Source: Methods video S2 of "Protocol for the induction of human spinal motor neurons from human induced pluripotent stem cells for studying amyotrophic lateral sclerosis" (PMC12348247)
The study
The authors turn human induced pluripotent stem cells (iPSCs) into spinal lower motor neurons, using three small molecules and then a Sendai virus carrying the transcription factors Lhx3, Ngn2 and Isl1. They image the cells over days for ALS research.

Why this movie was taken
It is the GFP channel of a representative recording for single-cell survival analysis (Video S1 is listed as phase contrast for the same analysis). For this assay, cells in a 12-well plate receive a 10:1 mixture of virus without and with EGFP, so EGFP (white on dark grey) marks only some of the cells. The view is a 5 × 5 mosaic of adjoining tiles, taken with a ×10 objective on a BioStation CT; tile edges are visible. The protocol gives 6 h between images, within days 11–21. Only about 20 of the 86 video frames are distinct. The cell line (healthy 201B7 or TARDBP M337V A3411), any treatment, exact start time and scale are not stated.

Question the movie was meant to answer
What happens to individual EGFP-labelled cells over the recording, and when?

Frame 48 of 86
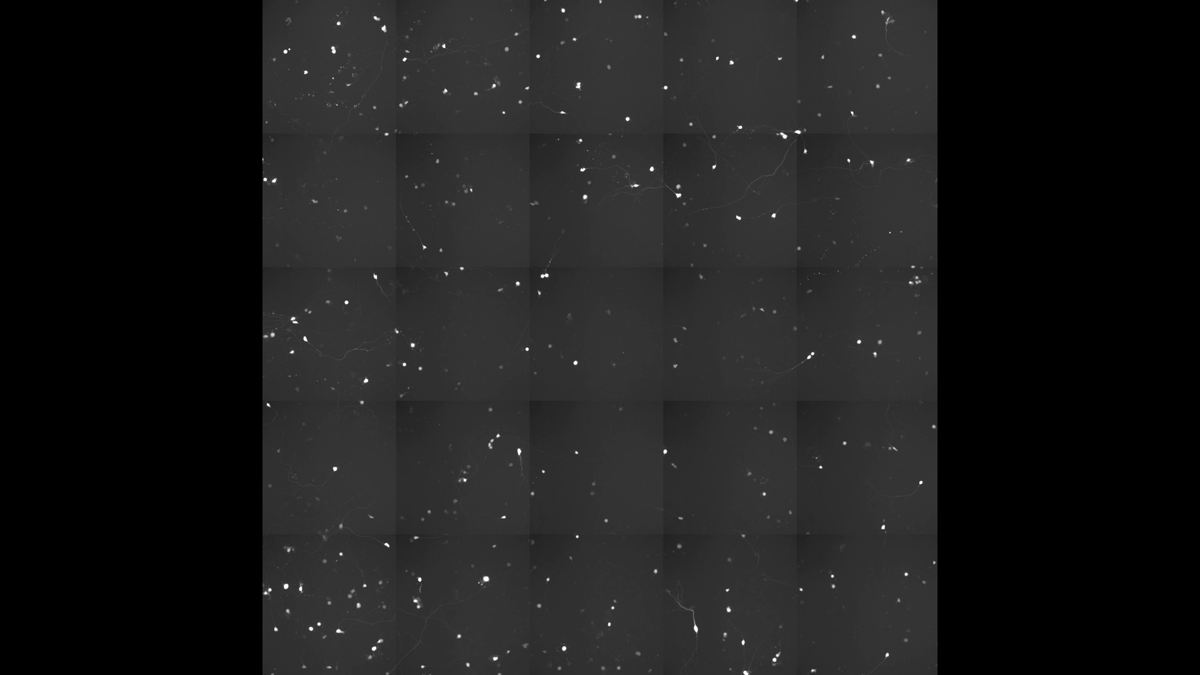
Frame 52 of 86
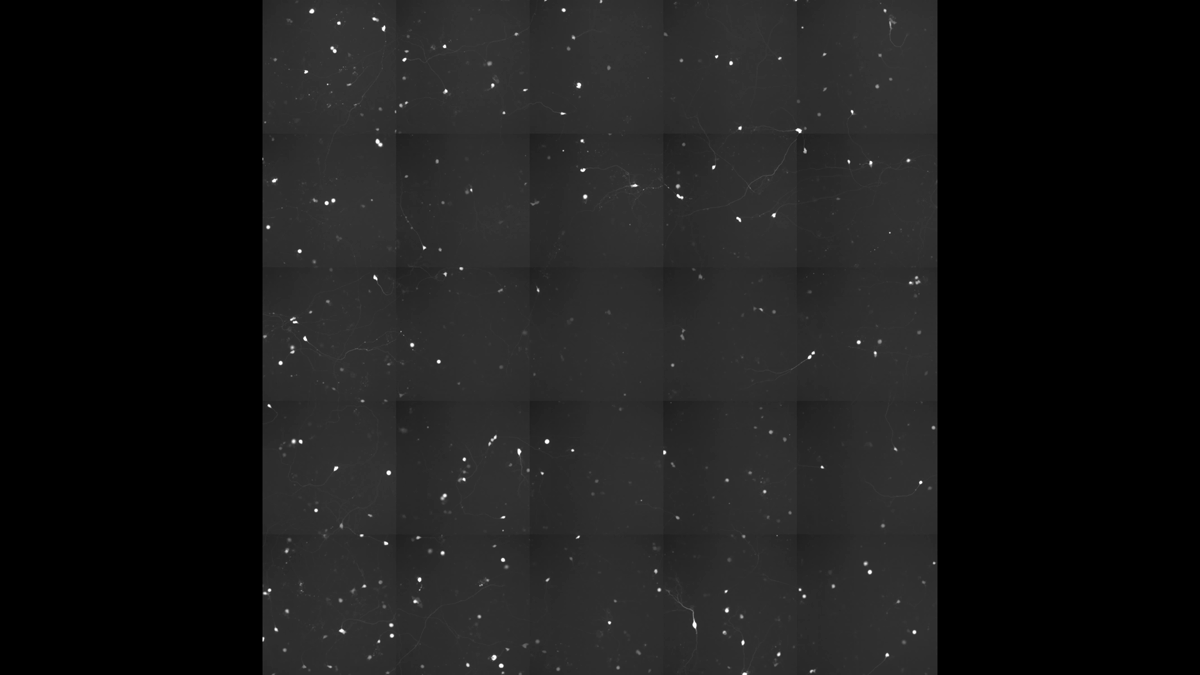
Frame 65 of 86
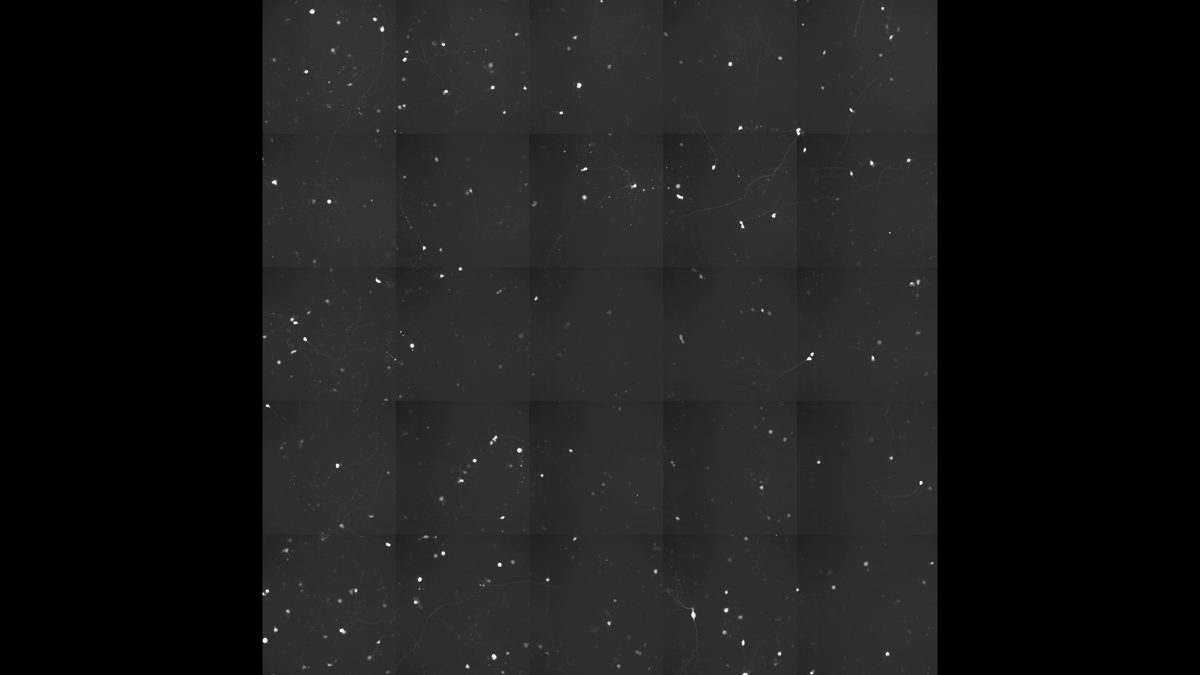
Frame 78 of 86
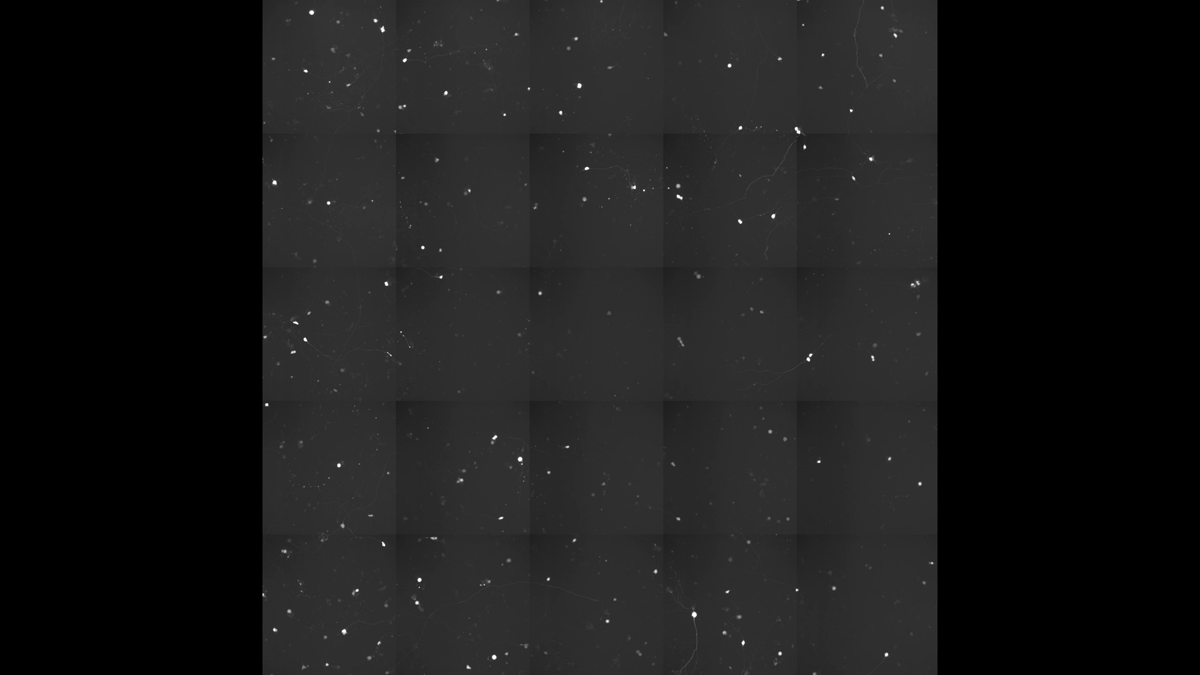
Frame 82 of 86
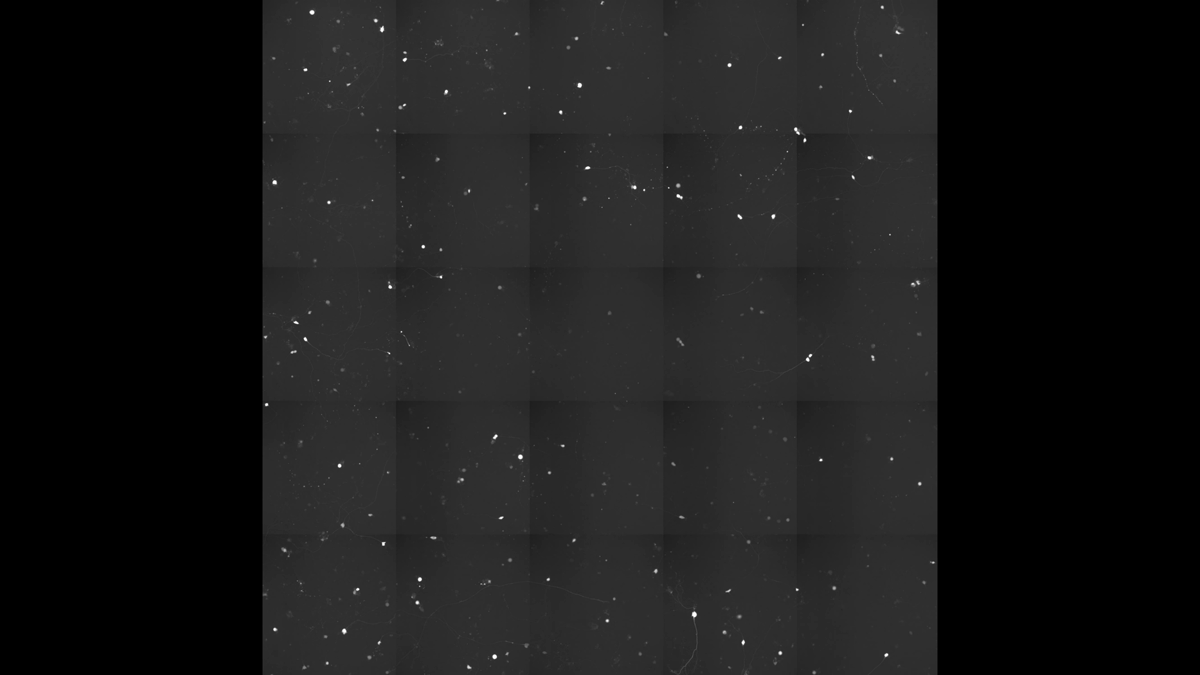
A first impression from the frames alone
Cells that lose their bright EGFP leave a dim, stationary residue for about a day instead of going dark. Frames: the pair is bright on arrival at frame 52, one cell is still bright at frame 61, and by frame 65 both are only a dim grey patch. That patch stays in place, at similar dimness, through frame 82 (four more acquisitions, nominally 24 h). The notes treat loss of EGFP as disappearance with a body left in phase contrast. Here the loss looks like a step to a stable low level. Inference: most soluble EGFP escapes through a ruptured membrane while some stays trapped, or dead-cell autofluorescence remains. If this is common, some of the many dim round objects, even at the first frame, are already dead, and a survival score based on visibility rather than a brightness drop would place death too late.

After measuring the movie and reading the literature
Some vanished glowing neurons leave a faint remnant
When a green-labelled motor neuron suddenly loses its glow but its body stays in place, a faint remnant, typically about a tenth of the glow, is often left behind and in some cases lasts a day, so the brightness cut-off affects when a cell is scored as lost.

No viability dye or second colour exists in this data set, so what follows shows a loss of signal and a remnant; death, membrane rupture and trapped EGFP are inferences.

The reported event is real. Two bright EGFP cells appear at frame 52 at the left edge, within a clump that landed during a field-wide disturbance. One is dim by frame 61, the other by 65. A dot with a diffuse patch remains in place, losing only 6% over four further acquisitions (900 to 843). Phase contrast of the same field shows the clump still there and in focus. Because the clump already had dim material beside the cells, this pair alone is not a clean case.

The population gives better evidence. Of 107 testable isolated losses outside the disturbance, 62 kept their phase body in place. Their median residue was 187 units, about 10% of the recorded earlier signal, against 24 for never-bright bodies; 57 of 58 exceeded the median of their local never-bright neighbours, and 35 of 62 exceeded the 90th percentile of all such bodies. So 27 of 62 did not clearly stand out. Ratios ranged from below 0.05 (17 of 62) to above 0.2 (11 of 62), which speaks against one fixed second level.

Persistence is mixed. Of 24 clear residues followable for 24 h, 13 stayed above the same cut-off and 12 were within 20% of their start. The featured pair is at the stable end.

The residue rises with earlier brightness (Spearman 0.63, n=83), more than selection alone produced in 500 permutations (maximum 0.50), but only 0.32 in the strictest set of 51. I take this as moderate support for residual EGFP over autofluorescence alone.

The first reader's extension to dim objects at the start is not established. They almost never brighten (1 of 2004 intervals), but some bear neurites, and neither movement nor phase texture separates them from bright cells.

For scoring, a cut-off of 40 grey levels adds about a quarter of an interval; a cut-off of 10 adds 1.6 and leaves 22% of 86 losses visible for a day. The paper passages I read give no criterion, and its survival plot shows curves only, so any effect on its results is unknown. GFP replication in another movie was not possible.

The phenomenon is known: the GEDI paper describes persistent fluorescent debris that obscures time of death, and slow EGFP decay in dead neurons. What is left is a counted example in human iPSC motor neurons.

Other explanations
1. Dead-cell autofluorescence alone, ~15%. For: the modest proportionality leaves room, and never-bright bodies were not sorted into live and dead. Against: residue depends on earlier EGFP and is ~6-8 times the median of never-bright bodies.
2. EGFP-labelled debris or neighbours formerly hidden by glare, ~10% as the main cause. For: the featured pair sits in a multi-body clump that already had dim material at frame 52, so this pair is not a clean example. Against: repeats at isolated cells; my ring test (6-9 px, 75th percentile below 3 grey levels) passed in 62 of 62 but cannot see material under the cell itself.
3. Defocus, ~3%. Against: neighbours and phase bodies stay in focus.
4. Bleaching or display change, ~2%. Against: losses are single-cell and spread over intervals; only the background steps down at frame 52.

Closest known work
Nearest: PMC8421388 (GEDI, Nat Commun 2021; passages opened). Same: fluorescence loss, indicating membrane rupture, marks neuronal death, but fluorescent debris often persists for days and limits identification of the time of death; EGFP in dead neurons decays with t1/2 20.7 h after glutamate. Differs: uses a death sensor, and I saw no per-cell residual fraction in the passages read. Left as new: only a quantified example in these human iPSC motor neurons.
PMC6100089 (passages opened): attributes end-stage GFP loss to leakage and degradation after membrane perforation, with apoptotic cells keeping GFP; A549 cells, no time-lapse.
PMC6224347 (passages opened): size and intensity thresholds exclude dead H2B-GFP nuclei; different label.
PMC12485920 (passages opened): GEDI protocol, no residue reported there.
PMC9449453 (abstract opening only): disappearance of label as toxicity sign.

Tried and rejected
Random-offset control landed on bright cells, unusable. Pooled losses resembled bodies chosen by phase texture (127 vs 98); that control included areas near dim EGFP cells, and this result went against the reading until losses were split by whether the body stayed and bodies were located individually. Motility as a sign of death in dim objects failed: median 1 px per interval for dim and bright. Over eight intervals dim objects moved net 4.1 px, bright 3.2 and residues 3.1 (n=26 tracked), so residues in general are not strictly stationary as the featured pair is, although tracking can jump between nearby objects. Two of 141 sites had a bright object later; inspection suggests cells arriving from outside, not recovery. Cut-off effect (86 losses, not restricted to body-retaining): extra visible time 0.28 interval at 40 grey levels with 2% visible 24 h; 0.76 and 9% at 20; 1.56 and 22% at 10; 3.21 and 47% at 5, the last inflated by nearby debris.

